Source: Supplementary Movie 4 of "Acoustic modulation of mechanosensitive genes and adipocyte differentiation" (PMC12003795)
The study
The authors use a vibrational transducer with a diaphragm touching the culture medium to send audible-range sound directly to cultured cells, and test gene expression, cell shape, signalling and differentiation.

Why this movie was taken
It is the silent control, with no sound emitted, for a matching movie of cells under 440 Hz sine-wave sound at 100 Pa. Mouse C2C12 myoblasts expressing EGFP-Lifeact (a label for actin filaments) were imaged live on a heated stage with a confocal laser-scanning microscope; line scans and z-stack projections were averaged. This is a processed movie, not raw fluorescence: each consecutive image was subtracted, and the colours show the change over 1 min. Green marks area that expanded and red marks area that retracted; the colours are not two different markers. Single panel. Images were acquired every minute for about 1 h (60 frames); no clock or scale bar is visible in the frames supplied.

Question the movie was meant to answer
Without sound, where and how much does the cell edge expand and retract from minute to minute?

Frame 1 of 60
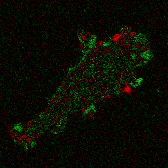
This mouse myoblast, a muscle precursor, is a single elongated cell that crawls and changes shape by remodelling its actin. In crawling cells generally, Arp2/3-branched actin polymerising against the membrane pushes out thin lamellipodia; new adhesions hold them to the substrate, while myosin II contraction and actin disassembly pull unanchored edge back. Lifeact binds filamentous actin, and subtracting consecutive images leaves only one minute's gains and losses, so stable stress fibres largely cancel out. With no sound emitted, the film measures how restless the edge is on its own, the baseline for judging the 440 Hz cells.

The cell is already active at its margin, in small separate patches rather than as one advancing front. The broad end extends in several places along its outer rim, while the edge just beside it withdraws. On one flank a strongly retracting patch sits next to an expanding one, perhaps a small protrusion swinging sideways or one collapsing as its neighbour grows. The narrow opposite end also gains and loses area, so neither end is clearly the front yet. The cell body shows only fine mixed speckle, probably mostly imaging noise with some actin turnover, and no coherent shift of the whole cell.

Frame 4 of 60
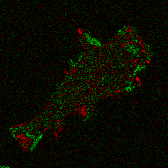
The myoblast keeps cycling its protrusions without committing to a direction: over these three minutes most edge segments that gain area soon give it back. On the flank near the narrow end, a protrusion spreads for two intervals and then withdraws for two. The lobe beside the broad end's notch first extends and then pulls in its tip, while the cell refills the spot lost earlier. That favours a small protrusion swinging out and back over the permanent collapse I had allowed for. The narrow end fans out, but its gains and losses swap places almost every minute.

Such quick reversals suggest that actin assembly is outrunning stable adhesion, so contraction and retrograde flow probably reclaim the new lamella; neither is labelled here. Some gains are steadier: the cell fills in the notch over successive minutes, and it now broadens the inner side of its side horn as the tip shortens. Without sound, local turnover is already substantial, with no clear net migration.

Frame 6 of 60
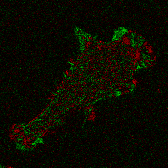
The myoblast keeps reworking the same edge sectors, and part of this now looks like membrane ruffling. At the broad end, the shoulder facing the side horn pulls back over one minute while actin signal appears just behind it. In the next minute the shoulder spreads again and that inner patch disappears. The lamella probably folded back or lifted and then re-spread, although local actin assembly and disassembly could look similar. The far rim does the opposite, extending first and then partly retracting, so protrusive activity shifts between neighbouring sectors.

The side horn, shortening earlier, now extends again. The notch edge also withdraws before partly refilling, so its filling was less steady than I said. Two changes do persist: the flank protrusion nearest the narrow end is lost, and gain beside the notch lobe shifts stepwise along the edge as the lobe's tip recedes, perhaps a travelling protrusion. Without sound, the cell still shows no clear net advance.

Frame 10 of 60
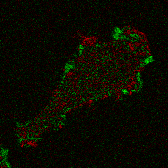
The myoblast shows its first hint of polarity: the narrow end shortens while the broad end keeps probing. Loss dominates at the narrow end for most of these four minutes, leaving its tip drawn back toward the body, probably because contraction outpaces new protrusion and weakens adhesion there. It could become the rear, but the gain is too patchy to call this migration.

The cell also clears side protrusions. The flank protrusion thins to a spike and is resorbed, and the horn, after a brief gain on its inner side, collapses, so its earlier re-extension did not last. A new small protrusion forms farther down the horn's flank.

At the broad end, the notch lobe surges in one minute, partly withdraws, then re-extends, ending farther out, so its recession was temporary. The shoulder withdraws and spreads again, as before. A neighbouring cell extends toward the narrow end, but no contact is visible, and the narrow end was already withdrawing.

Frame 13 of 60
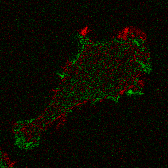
The myoblast rebuilds some of the edge it had just given up, so its hint of polarity fades. The narrow end gains area along its sides and tip, loses the tip a minute later, then spreads it again while one corner withdraws. This weakens my suggestion that it was becoming the rear: adhesion there probably still lets new protrusions form.

The side horn's collapse was also temporary. It pushes out, then gains on the side away from the shoulder while losing the facing side, so it narrows and tilts before its tip retracts. Arp2/3-driven regrowth followed by contraction would fit, though neither is labelled.

The shoulder ends in broad withdrawal along its rim, with new actin signal just behind, another possible fold-back. Around the notch, the lobe withdraws, surges and shifts its gain to its underside. By contrast, a small protrusion on the flank facing it, near the narrow end, is lost over two minutes, and the adjoining concave edge draws in as a thin line, probably under contractile tension.

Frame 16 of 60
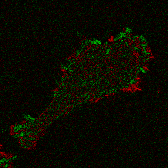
The myoblast strips down two of its longest-lived side protrusions, leaving the broad end more compact. The side horn keeps losing its tip for two more minutes without regrowing between steps, until its body merges with the edge and only a thin, faint spike still stands out. A spike that remains after its sheet has gone would fit a filopodium or retraction fibre still held at its tip. The notch lobe, after its underside gain, erodes at its corners and then along its outer side before withdrawing as one broad patch. Steady shortening followed by abrupt loss would fit contraction pulling on weakening adhesions, which then let go, but adhesions are not labelled.

The concave edge between horn and shoulder draws in as a thin line for two minutes, consistent with tension along it. A small protrusion then appears there and is gone a minute later, while the edge on both sides of it extends, so protrusion seems to restart locally once most of the horn is cleared. The shoulder alternates as before.

The narrow end trades tip for corner, gaining on the side away from the notch while its tip goes out and back. The cell redistributes its edge without clear net advance.

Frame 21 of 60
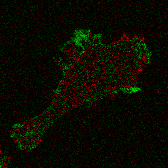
The myoblast now builds its largest protrusion so far, on the horn-side flank of the broad end, where only the horn's thin spike was left. It starts as a small outgrowth farther down the flank, then spreads into a wide patch as the edge beside it withdraws. Next a spike appears closer to the shoulder, and in the last minute a broad sheet fills that area, adding about 3% to the cell's area in a single patch. Branched-actin assembly probably drives this lamella. Along the body's former margin, paired lines of loss and gain suggest that an edge actin bundle is shifting or being dismantled, although a displaced fold could look similar.

The shoulder withdraws in most of these minutes, with only a brief regrowth, so protrusion is moving toward the horn side. The two regions may compete for actin or membrane, but that is a guess.

The notch lobe regrows, falters, then surges again, so its resorption was temporary too. The narrow end still gains and loses in turn. Without sound, protrusion can still intensify sharply in one sector.

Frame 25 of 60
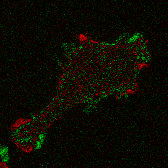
The myoblast fails to consolidate the large horn-side lamella it had just built. In one minute the outer sheet withdraws while actin signal rises at its base. That inner signal then disappears as a smaller patch and a spike push out, and these too are lost over the next two minutes. The first step probably was the sheet folding back as a ruffle, though contraction gathering actin inward would look similar. Fast assembly alone therefore did not secure the lamella; weak adhesion is a likely reason.

Protrusion returns to the shoulder, which withdraws, regrows and ends with a strong gain as the horn-side tip recedes. This fits the competition I guessed at, but does not prove it. The notch lobe gains, then erodes at its corner and underside, while a faint outgrowth starts farther along that flank.

The narrow end spreads along its tip and outer side while losing its notch side, then reverses exactly a minute later, like a sideways sway; the broad end does not shift with it, so stage drift is unlikely.

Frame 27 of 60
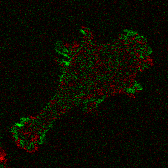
The myoblast restarts protrusion on the horn-side flank just after losing its tip there. Within one minute a spike pushes out beyond the lost patch; in the next, its tip gains on the side away from the shoulder and loses weakly on the other, so it tilts rather than collapsing. Farther down the flank, a faint lamella gains for three successive minutes and then shows bright streaks, probably actin bundles or folds, as the edge nearer the spike withdraws. Actin assembly evidently can restart quickly here, although adhesion is not labelled.

The shoulder keeps gaining along much of its rim over the same minutes, which weakens my idea that the two regions compete. The notch lobe loses its inner underside while gaining toward its tip and the notch, so it shifts sideways. The faint flank outgrowth grows for another minute, then begins to withdraw.

The narrow end reverses its sway once more, then widens on both sides as its tip edge thins back, so it is not simply rocking.

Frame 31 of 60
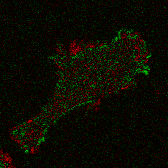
The myoblast clears protrusions on both sides of its broad end while starting a new one between them. The horn-side spike loses its tip abruptly, then its remnant; its tilt was therefore a prelude to collapse. The lamella farther down the flank spreads for one more minute, then loses its outer rim, and a patch nearer the spike's old base follows. The notch lobe also drops its tip in one abrupt step and keeps eroding, as slipping adhesions might allow.

The concave edge between spike and shoulder first gains a thin line, then withdraws along its length two minutes later, together with the shoulder rim and notch lobe. Loss on opposite sides argues against stage drift and fits a brief rise in contractility, though myosin is unlabelled. Actin signal rises behind the shoulder rim, another likely fold-back, before its horn-facing side spreads again.

A small spike on the shoulder's notch side thickens over two minutes. The flank outgrowth regrows, then withdraws; the narrow end loses both corners, then partly rebuilds.

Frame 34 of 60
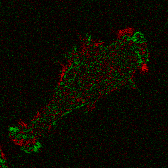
The myoblast launches a rounded protrusion from the concave edge between the cleared horn-side flank and the shoulder, then starts dismantling it. It appears whole within one minute as a rounded outgrowth with curved internal actin signal. Next minute it loses its outer, shoulder-facing side while gaining at its base, leaving a small spike. A curling lamellipodium is likely; a bleb pushed out by the contraction I suggested earlier would also fit, but one-minute sampling cannot separate them.

The horn-side flank keeps losing remnants, then draws in as a thin line, so the cell is smoothing this margin. The spike on the shoulder's notch side is also cleared. The shoulder first gains along its outer rim, then loses its horn-facing crest in one broad patch while curved actin signal rises beside it, again probably a fold-back.

The narrow end spreads around its tip, drops its notch-side corner, then regains it as the opposite corner extends and the tip between them withdraws. The neighbour reaches closer for a minute and then draws back, leaving a clear gap throughout, so contact is not needed to drive this end's cycling.

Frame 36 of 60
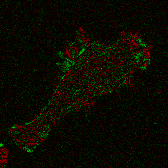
The myoblast restarts protrusion along the flank it had just smoothed, and activity steps down that flank away from the shoulder. The small spike left by the rounded outgrowth lengthens into a broad finger within a minute, while a second, rounded sheet spreads beside it. A minute later the finger loses its tip and shoulder-facing side, the sheet loses its interior as a bright actin streak appears at its base, and a spiky patch emerges farther along. This order resembles the lateral protrusion waves known in other crawling cells, where branched-actin assembly excites neighbouring edge, but independent bursts could look the same. The streak may be a folded ruffle or contracted actin.

The shoulder loses the curved actin that formed beside its crest, supporting a transient fold, then withdraws part of its outer rim with new signal behind. Its notch-side spot regrows, while the notch edge draws in and the lobe's spike is lost. The narrow end loses both new corners, then quietens, with small gains at its tip and notch side.

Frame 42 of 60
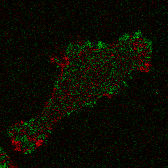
The myoblast dismantles the horn-side protrusions in sequence and pulls the edge behind them taut. The finger's sheet first re-spreads, then loses its outer part and its remnant, while spiky gain persists farther down the flank for two minutes before that too withdraws. Loss following gain along the flank supports a lateral protrusion wave, although independent bursts remain possible.

The concave edge beside the shoulder then draws in over two minutes, with a thin line of new actin signal just inside the lost rim. An edge bundle probably moves inward with the membrane, pulled by myosin (unlabelled). One minute later small protrusions sprout from that edge, so the retraction does not block local actin assembly.

The shoulder loses its crest, then rebuilds it over the last two minutes. Its notch-side corner gains and loses in alternate minutes, as does much of the narrow end's tip, so these protrusions turn over near the sampling limit. The notch lobe surges and is lost within about two minutes, and a patch appears farther along its flank. Without sound, the cell still makes no clear net advance.

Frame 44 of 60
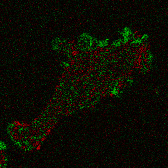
The myoblast goes from pulling in to protruding across much of its broad end within a minute. First the finger's remnants and the flank below them withdraw as a thin line with actin signal just inside, again suggesting an edge bundle carried inward, while the shoulder loses its crest and outer rim. Then a rounded lamella and smaller patches spread along the formerly concave edge up to the shoulder. Several sites starting together fit a drop in edge tension or a broader burst of Arp2/3 activity better than a lateral wave, though neither is measured and one-minute sampling could hide a fast wave. A new corner above the cleared finger extends for both minutes.

The actin signal that rises behind the shoulder's lost rim largely disappears as the rim regains area, supporting a fold that re-flattens. The narrow end gains two corners, then loses area at both while its outer rim spreads. These mixed directions argue against stage drift.

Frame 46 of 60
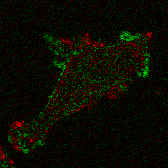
The myoblast takes back more than half of its broad burst within two minutes, so starting many protrusions together did not secure the edge any better than local ones did. The patches along the formerly concave edge and the shoulder crest withdraw in the same minute, and the rounded lamella's remnant follows. This joint loss fits a shared swing in tension or actin assembly, though neither is measured. The crest then re-extends, while the shoulder's outer rim withdraws with actin signal behind it and re-spreads as that signal fades, another likely fold-and-flatten cycle. Gains elsewhere outweigh these losses, so the cell's total area still rises slightly.

The horn-side corner is the clearest gain to persist: it extends for a further two minutes, then loses its shoulder-facing side as it lengthens outward, so it tilts away. A patch also sprouts below it.

The flank below that patch bows outward as a thin line while part of the opposite flank draws in. The cell's neck therefore shifts sideways a little; a fixed speck beside the cell does not move with it, so this is not stage drift. The notch lobe splits its gain, then withdraws.

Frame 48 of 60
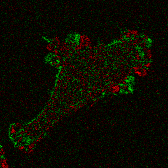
The myoblast keeps bowing its neck toward the horn side while recycling protrusions at both ends. The horn-side flank gains as a thin line for a third minute, and the opposite flank loses area, though more weakly by the end. This persistence supports a real neck shift, perhaps from uneven tension along its edge bundles. Drift alone is unlikely, because the notch lobe surges the opposite way, toward the shoulder.

The horn-side corner does not last: it loses its tip, then more of its body, leaving a thin, filopodium-like streak of new actin signal that could also be a folded edge. The patch below it keeps spreading. A rounded lamella forms beside the corner within a minute, then gains on the corner side while losing the shoulder side, so protrusion moves sideways.

The shoulder rim withdraws with actin signal just behind, another likely fold-back, and its notch-side corner is lost. The narrow end loses much of its tip, then re-extends its outer rim a minute later.

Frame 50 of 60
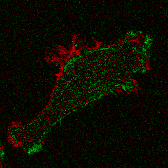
The myoblast abruptly lets go of most of its horn-side corner, its largest single-minute retraction so far: it withdraws from about 9% of its area while gaining less than 4%. The warning comes a minute earlier, when the filopodium-like streak and the rounded lamella are lost and only a small spike forms nearer the shoulder. Then the corner, lamella remnant and that spike collapse together, leaving a narrow tongue and a few ragged strands outside the new margin. The area is lost in radiating streaks, probably the corner's actin bundles, and a curved band of new actin signal marks a smoother margin behind it. This fits most adhesions giving way under load so that edge bundles recoil inward, with the tongue still held, though neither adhesion nor myosin is labelled.

The neck swings back in the same minute, its horn-side flank drawing in as the opposite flank gains a thin line. So the earlier bow was temporary, and the corner may have been the anchor holding it.

The shoulder re-extends its crest and outer rim, while the notch lobe advances, then loses its outer edge. The narrow end spreads, then drops its tip as its notch-side corner grows. These mixed directions argue against drift alone.

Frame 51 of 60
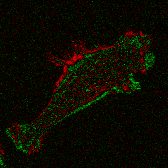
The myoblast continues to recoil from its failing horn-side corner, so the release was not finished in one minute: this minute's loss, again about 9% of the cell's area, is almost as large. The margin where the corner stood withdraws further as a thick band, with actin signal rising just inside it along much of its length, as expected if the cortex and its actin bundles are carried inward. Outside it, the last tongue of the corner loses area along both sides, with a slight gain between, and narrows to a single long, straight fibre beside a few shorter ones. These are probably retraction fibres, left where some adhesions still hold at their tips while the membrane between them is drawn in.

The opposite flank now bows outward as a much stronger line than a minute ago, with loss just inside, so an edge bundle probably moves with it. This supports the corner having anchored the body against tension from that side.

The shoulder loses its crest, with actin signal behind, but pushes a rounded patch from its outer rim. The notch lobe re-extends, and the narrow end regains its tip while losing its notch-side corner, so drift alone cannot explain the shift.

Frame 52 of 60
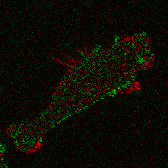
The myoblast's recoil slows sharply but is not over: where the corner stood, the thick band of retreat is reduced to fainter, broken loss, yet the cell still shrinks by a net 4% or so in this minute. The opposite flank keeps moving outward as a thin line at about last minute's pace, now more toward the narrow end than beside the corner. A large release followed by slowing movement that spreads along the neck fits viscoelastic relaxation, as seen when stress fibres are cut in other cells (PMC4559901), although tension is not measured here. The longest retraction fibre fades and thins without matching gain but still stands out from the margin, so its tip probably remains attached while the fibre loses actin. A shorter one shows paired gain and loss, suggesting it shifts sideways.

Protrusion restarts as the recoil slows. Small patches extend on the horn-side margin nearer the shoulder and at the shoulder's horn-facing corner, and a rounded, curled outgrowth, probably a small ruffle, forms on the opposite flank below the notch lobe. Elsewhere the usual cycling continues: the notch lobe drops its tip, the shoulder's new outer patch withdraws with actin signal behind it, and the narrow end loses its tip and notch-side corner.

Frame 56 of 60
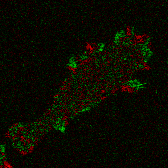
The myoblast finishes settling after its corner release and then restarts protrusion on both flanks. For two more minutes the horn-side flank of the neck draws in as a thin line while the opposite flank gains, so relaxation probably spread slowly along the neck. The last long retraction fibre disappears in the first of these minutes, and the shift fades by the third.

As it fades, small lamellae regrow along the horn-side margin, including where the corner stood, so losing adhesion there did not prevent new actin assembly. The one nearer the shoulder is soon lost as a small patch appears beside it; the other gains outward while losing its base side.

The notch lobe withdraws and the curled outgrowth below it vanishes, then the lobe surges back as a broad sheet within a minute and next extends spiky tips while losing its underside. A new protrusion grows over two minutes on that flank, near the narrow end. Lower edge tension after the recoil could favour this restart, but that is a guess. The shoulder and narrow end keep cycling.

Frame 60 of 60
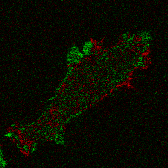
The myoblast swaps sides: it dismantles the notch lobe stepwise while rebuilding broad lamellae on the horn side. The lobe first loses its spikes, then its interior and underside, until its remnant and the adjoining notch edge withdraw. Horn-side protrusion moves from a rounded patch to a spike nearer the shoulder, then to two broad patches around the old corner site as that spike is lost.

The flank below the lobe draws in as a thin line while the horn-side flank bows outward, clearly at two minutes and last. The body probably shifts toward its newly protruding side as the lobe's adhesion weakens, though adhesion and tension are unmeasured.

The protrusion near the narrow end is unusually persistent, gaining at its outer edge through all four minutes, so some new edge is held. The shoulder gains and loses a spike within two minutes; the narrow end spreads, then partly withdraws. Without sound, the edge stays highly active but local and largely reversible, with no clear sustained advance over the hour.

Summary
The myoblast remodels its actin at the margin continually. In crawling cells, branched-actin assembly pushes thin lamellae outward, adhesions hold some of them, and contraction and disassembly reclaim the rest. Lifeact differences show these minute-to-minute gains and losses, but not adhesion or myosin. From the start, small protrusions at both ends and on side lobes extended and were usually lost within a few minutes. The cell reduced its side horn to a thin spike by about 15 min, then built a large lamella there by about 20 min and lost most of it by 24 min. Later protrusions stepped along that flank (about 33–41 min), and a broader burst at 43 min was more than half reclaimed by 45 min. The cell's spread area nevertheless crept up to about 14% above its start. At 49–51 min the horn-side corner collapsed, and within four minutes the cell lost about 17% of its area as the neck shifted, probably while stored tension relaxed. Protrusions then regrew on both flanks; by 59 min the notch lobe had withdrawn, new lamellae spread on the horn side, and one protrusion near the narrow end had grown steadily for several minutes. The cell ended within about 2% of its starting area and made no clear sustained advance.

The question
The movie shows clearly where the edge changes; how much can be estimated only as a share of cell area. Without sound, the edge changes mainly in local patches at the shoulder, horn-side margin, notch lobe and narrow end (frames 1, 16, 34, 48 and 60). The neck usually changes less, as thin lines (frames 48 and 60), and speckle in the cell body behaves as imaging noise. In the matching raw film of the same cell, about 5% of the cell's area is gained and about 5% lost each minute; up to a third of that could be edge noise. Roughly two thirds of newly gained area is lost again at least once within three minutes, a share that edge noise inflates. The largest single-minute gains are at frames 26 and 44 (7–8% of cell area); the largest losses are at frames 50 and 51 (about 9% each). Without a scale bar I cannot give speeds, and folded ruffles can mimic edge movement. The single 440 Hz cell spread by about 40% over its hour, unlike this one, but one cell per condition, at different starting shapes, cannot show that sound caused it.

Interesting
First, the corner collapse (frames 50–56) was followed by minutes of fading neck movement while the opposite flank bowed outward and a retraction fibre held for about two more minutes. One adhesion site may balance tension across the cell. I am moderately confident of the linkage, less of its cause. Image paxillin and myosin II, cut the corner by laser, and repeat with blebbistatin.

Second, protrusions keep returning to the notch lobe and horn-side margin after being cleared (frames 1, 16, 48 and 60). Lasting adhesions, local Rac activity or edge curvature could mark these sites; fibroblasts on square islands extend lamellipodia from corners when stimulated, which needs paxillin (PMC3237434). The recurrence is clear; its cause is unknown. Kymographs with a Rac sensor, and cells on micropatterns, could separate these.

Third, activity sometimes steps along the flank (frames 34–42), yet at frame 44 many sites start together. Both laterally travelling and synchronised protrusion are known in other cells (PMC3914813). This cell may switch between travelling actin waves and shared tension changes. My confidence is low at one-minute sampling. Imaging every few seconds with Arp2/3 and membrane-tension reporters, with and without CK-666, would test it.

